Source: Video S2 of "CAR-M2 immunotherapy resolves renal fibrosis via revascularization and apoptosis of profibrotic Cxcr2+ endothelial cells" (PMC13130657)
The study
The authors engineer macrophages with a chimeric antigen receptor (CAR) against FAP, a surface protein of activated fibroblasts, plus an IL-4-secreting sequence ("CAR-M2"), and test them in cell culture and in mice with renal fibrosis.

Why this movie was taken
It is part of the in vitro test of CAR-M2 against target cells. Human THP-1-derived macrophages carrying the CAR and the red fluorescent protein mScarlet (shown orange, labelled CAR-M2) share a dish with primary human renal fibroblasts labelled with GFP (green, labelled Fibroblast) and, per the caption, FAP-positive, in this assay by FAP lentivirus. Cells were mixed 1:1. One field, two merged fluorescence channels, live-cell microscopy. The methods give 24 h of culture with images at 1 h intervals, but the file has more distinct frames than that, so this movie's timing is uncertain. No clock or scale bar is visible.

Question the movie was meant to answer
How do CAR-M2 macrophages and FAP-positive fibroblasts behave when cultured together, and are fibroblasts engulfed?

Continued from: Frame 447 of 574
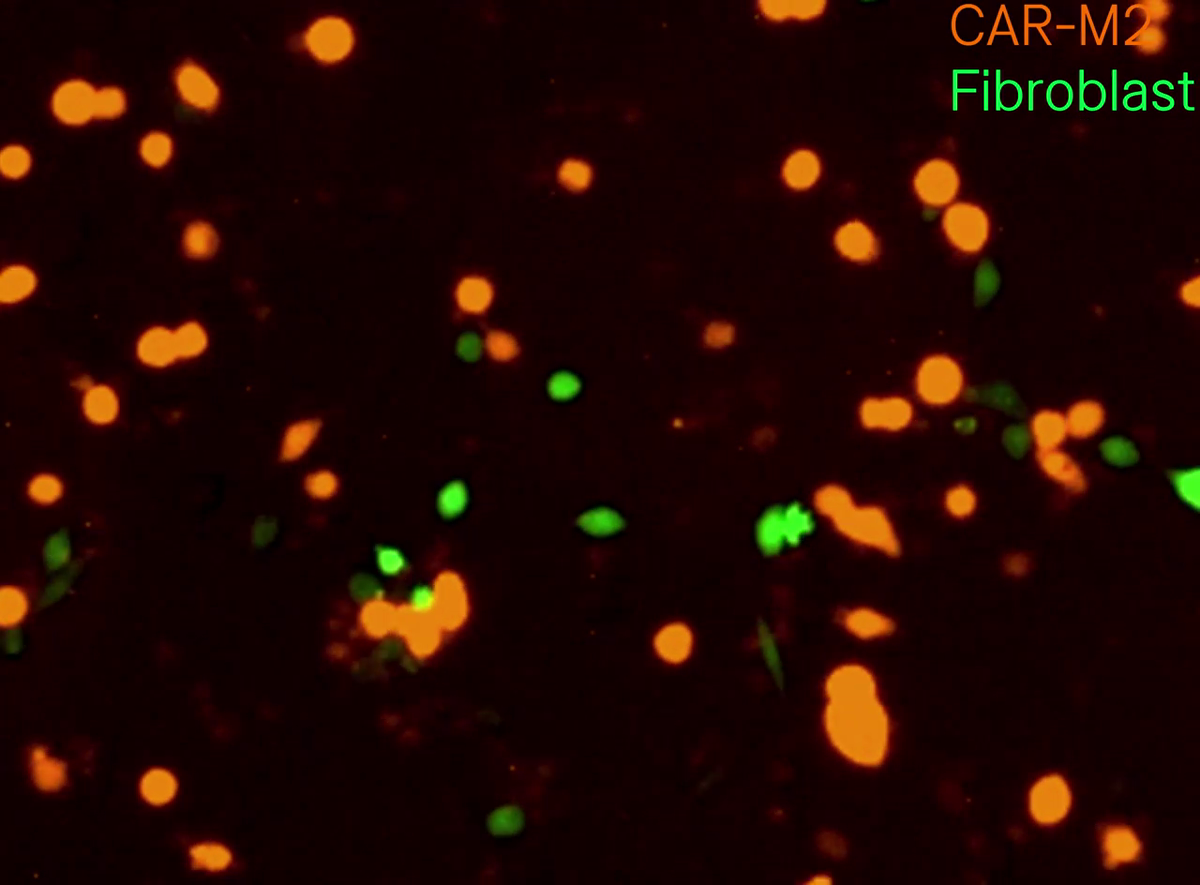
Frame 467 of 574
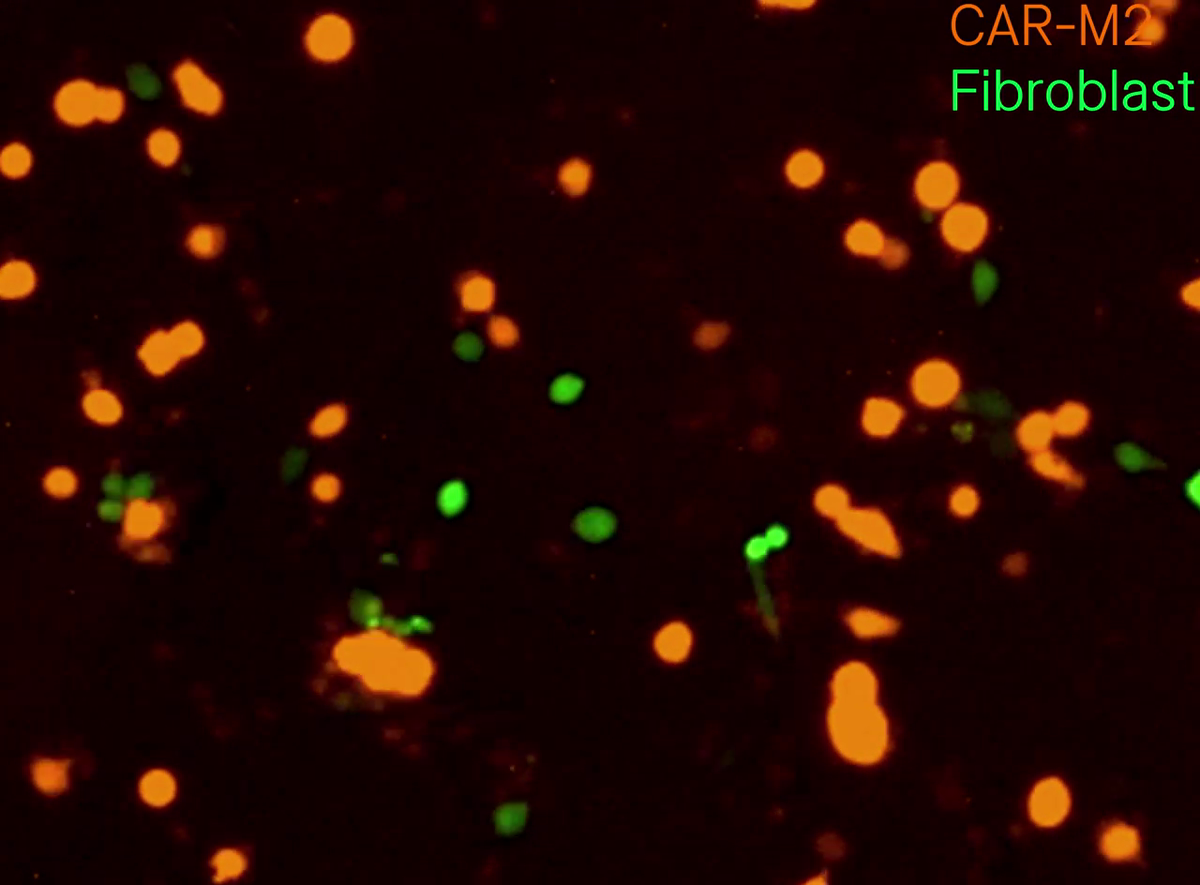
The central knot now gives its clearest view of a fibroblast breaking up against macrophages, and the pieces lie outside them. The macrophages draw into one compact mass and shift away, uncovering the GFP they overlapped as a hollow, lumpy body that becomes beads along their border. The bright round fibroblast nearby then vanishes abruptly, leaving a speck, and may have added fragments. CAR-triggered killing or nibbling is possible, but so is apoptosis; the exposed GFP argues against whole-cell uptake.

At the left, fibroblasts spread into a ragged sheet, then suddenly appear rounded, as three lobes, beside a macrophage trailing torn-looking processes. It probably crawled in from the edge, where one is now missing. Contact may have prompted the contraction.

Right of centre, the presumed daughters condense into two small bright spheres with no macrophage touching them. The jagged outline was therefore more likely blebbing than ruffling, and these cells are probably dying.

At upper left, a dim fibroblast emerges rounded between macrophages.

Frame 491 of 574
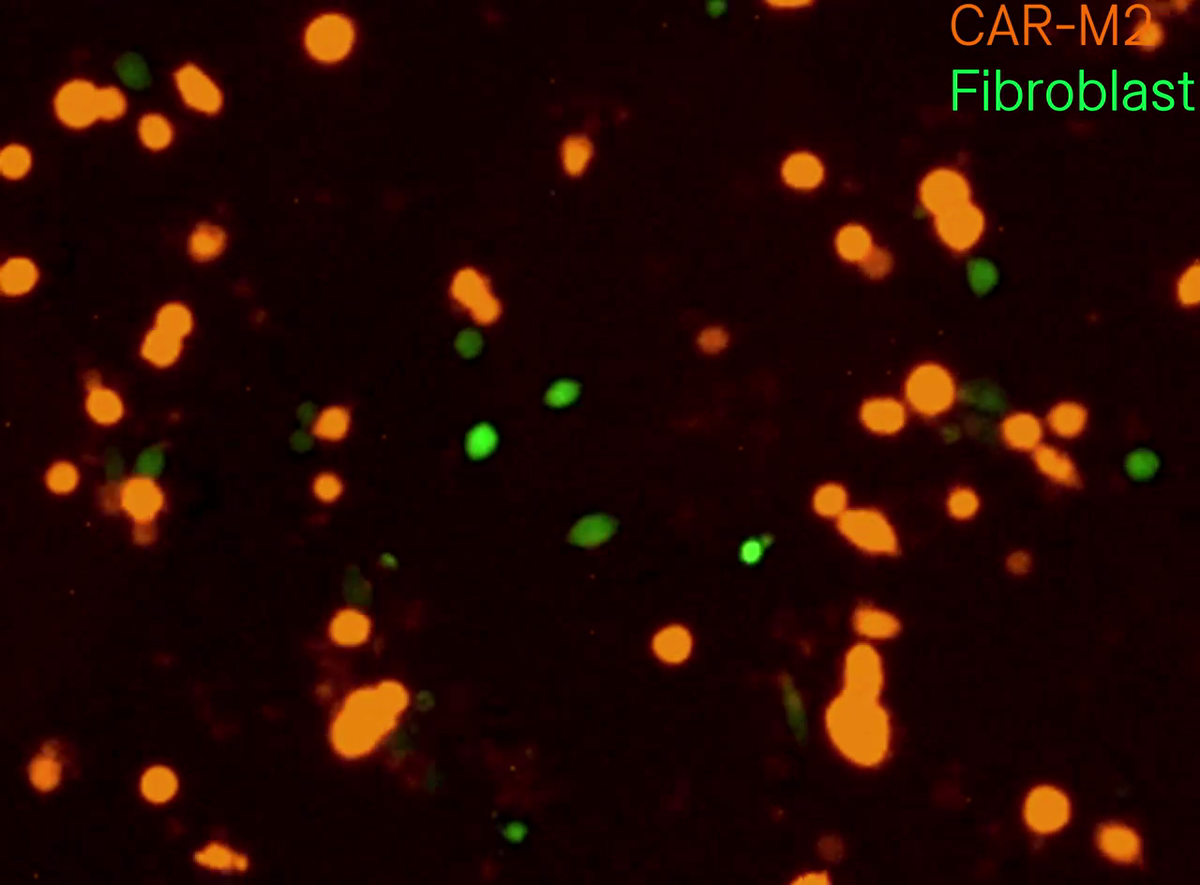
The macrophage knot is breaking apart without holding on to the fibroblast remains beside it. The GFP beads come off its border, scatter and fade while still outside the cells, as expected for debris from a lysed or apoptotic fibroblast; a small swallowed share cannot be excluded. One macrophage then separates and the rest move away, briefly uncovering dim GFP underneath, so some material had been beneath them. The fibroblast left behind thins into a dim spindle.

At the left, the three-lobed group loosens beside its macrophage: one lobe lengthens and the lower one is lost from view at the macrophage's edge, leaving uptake or stacking possible. A dim fibroblast nearby rounds and becomes two bodies against another macrophage, probably by dividing.

Death without contact continues. Right of centre, one bright sphere shrinks to a speck, supporting the earlier reading of dying daughters, while the spindle beneath moves off, showing it was a separate cell. Near the bottom, an untouched fibroblast turns ragged and shrivels to a small bright remnant, consistent with apoptosis.

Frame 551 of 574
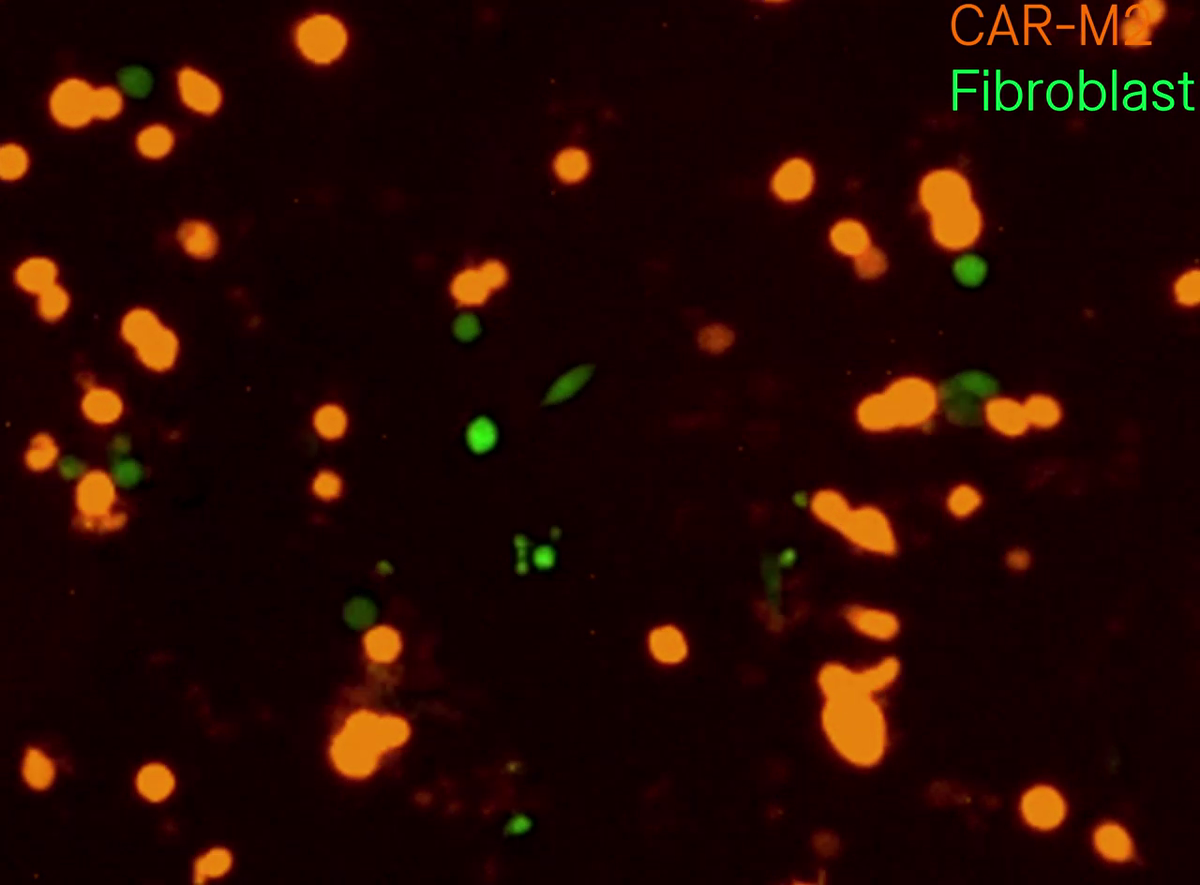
Fibroblasts with no macrophage touching them are still dying. An isolated central fibroblast rounds up early, stays a smooth sphere for most of the interval, then abruptly becomes a smaller body ringed by beads. Apoptosis fits; the long rounding may reflect stalled mitosis, since earlier cells thought to be dividing separated from this shape. At far right, another turns ragged, dims and disappears alone. The last bright sphere right of centre breaks into specks; one reaches a macrophage's edge, where it could be taken up as debris, but remains outside.

Contact remains inconclusive. The dim pair beside a left-hand macrophage fades gradually, leaving no visible GFP inside, so digestion, lysis or focus drift all fit. The left cluster stays rounded outside its macrophage. At right, a fibroblast rounds into a compact body, then broadens again as macrophages close on both sides of it, so it survives the contact. Those macrophages press together in pairs until each pair shares an outline, which could be adhesion or fusion.

At lower left, a rounded fibroblast briefly looks like two bodies, then one again, suggesting failed division or overlap. The giant macrophage extends a side arm, leaving fusion unresolved.

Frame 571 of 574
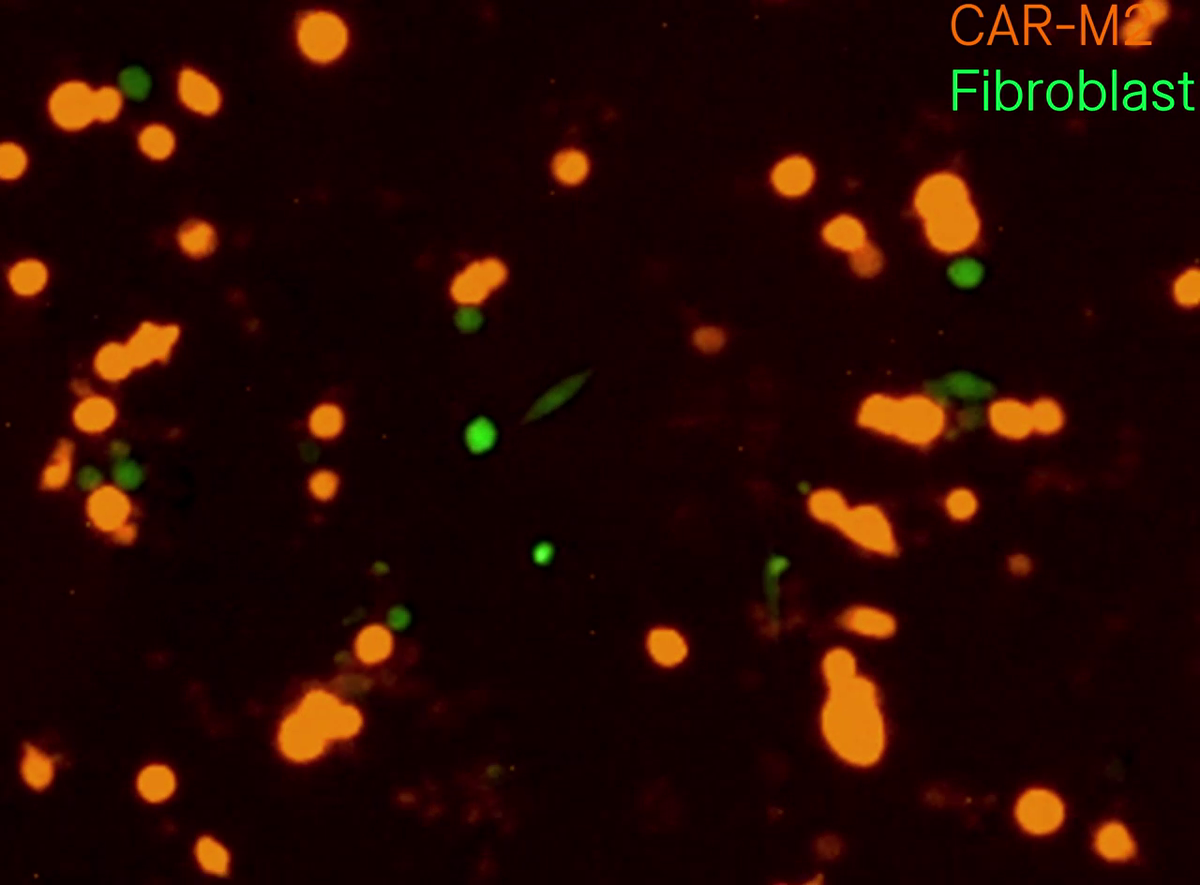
Fibroblast death ends this record without a clear engulfment. The rounded fibroblast at lower left stays a dim sphere against its macrophage, then abruptly becomes a small, brighter body on the macrophage's other side, leaving faint GFP scraps. Apoptotic shrinkage fits, and makes the failed-division idea less likely unless a stalled mitosis led to death. CAR-triggered killing is possible, but the main remnant stays outside. As the larger macrophage group below moves away, it uncovers faint GFP, perhaps debris or a thin cell.

The isolated central fibroblast sheds its beads early and remains a compact, bright body, consistent with an apoptotic remnant. Near the bottom, another untouched remnant disappears. With no macrophage touching either, local clearance does not explain these losses.

At right, the fibroblast flanked by macrophages stretches thinner as they press close, yet remains visible. The left cluster's rounded fibroblasts also persist outside their macrophage. The giant macrophage withdraws its side arm, so that was a transient protrusion; fusion stays unresolved.

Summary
CAR macrophages are designed to grip FAP on fibroblasts; in other CAR macrophages, that binding can trigger actin-driven biting and, less often, whole-cell engulfment (PMC6008046). The record holds 95 distinct images, each shown for five frames. If they span the stated 24 h, they are about 15 min apart, but no clock confirms this.

At frame 101, roughly 65 mostly rounded fibroblasts are mixed with the macrophages. By frame 117 many are spreading, as recently plated cells would. Through about frame 417, fibroblasts crawl and some probably divide, while others bleb, fragment or vanish. Macrophages stay mostly compact and local, although some explore, clump and press against fibroblasts, and two vanish themselves (by frames 131 and 161). A central knot repeatedly overlaps fibroblasts that re-emerge bright (frames 311-447), so stacking explains most of that overlap. Around frame 467 a fibroblast breaks into beads along the knot's border, and these later scatter. By frame 571 about 18 GFP-positive bodies remain, several of them remnants, and the GFP-covered area is under 15% of its starting value, while most macrophages persist. Death probably accounts for much of this decline, but detachment and departure from the field contribute uncertainty.

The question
Partly answered. The two cell types touch repeatedly, and fibroblasts become far fewer (compare frames 101 and 571), but no whole fibroblast is clearly enclosed and digested. Contact gives mixed outcomes: some fibroblasts escape intact (frames 331 and 391), while others collapse beside macrophages (frames 447 and 467). The best sign of uptake concerns pieces: a macrophage left of the central cluster holds GFP debris on its rim from about frame 196, and a piece passes within its outline and fades by frame 271. The whole-cell candidates, near frames 181, 251 and 311, stay ambiguous or resolve as stacking. From about frame 481 macrophage interiors show no measurable GFP beyond their own signal. A companion close-up of these cultures shows a round GFP body, then granular GFP, over a macrophage mass; the nearest match here is faint mottling near frame 266. Rapid quenching or digestion could hide swallowed GFP, so uptake is not excluded. Untouched fibroblasts also die, and this movie has no control without the CAR or without FAP, so it cannot attribute the loss to CAR recognition.

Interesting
1. Fibroblasts die without visible macrophage contact, with blebbing and fragmentation (frames 161-197 and 491-551). Secreted factors, earlier brief contact, transduction stress or phototoxicity could contribute. I am confident of the untouched losses, not of their cause. Compare fibroblasts alone, transwell cultures and macrophages lacking CAR or IL-4, with a caspase reporter.

2. Some macrophages come to share outlines, including the giant cell with its neighbour and an upper-right pair (distinct at frame 447, joined at 571). IL-4 induces macrophage fusion in other cultures (PMC4675895), but the giant pair parts almost completely near frame 201, and the saturated display merges touching cells. Confidence in fusion is low. Mix macrophages carrying two different reporters and image membranes and nuclei in three dimensions.

3. Macrophage mScarlet brightens: many initially dim cells roughly double in displayed signal by about frame 400. Lasting rounding is not evident, since macrophages are roundest at frame 101, elongate somewhat by about frame 181 and partly round again. Reporter accumulation, changed activation or settling into focus could explain the brightening. I am confident of it, unsure of the cause. Image macrophages alone at fixed exposure with z-stacks, alongside reporter transcript and M2-marker measurements.

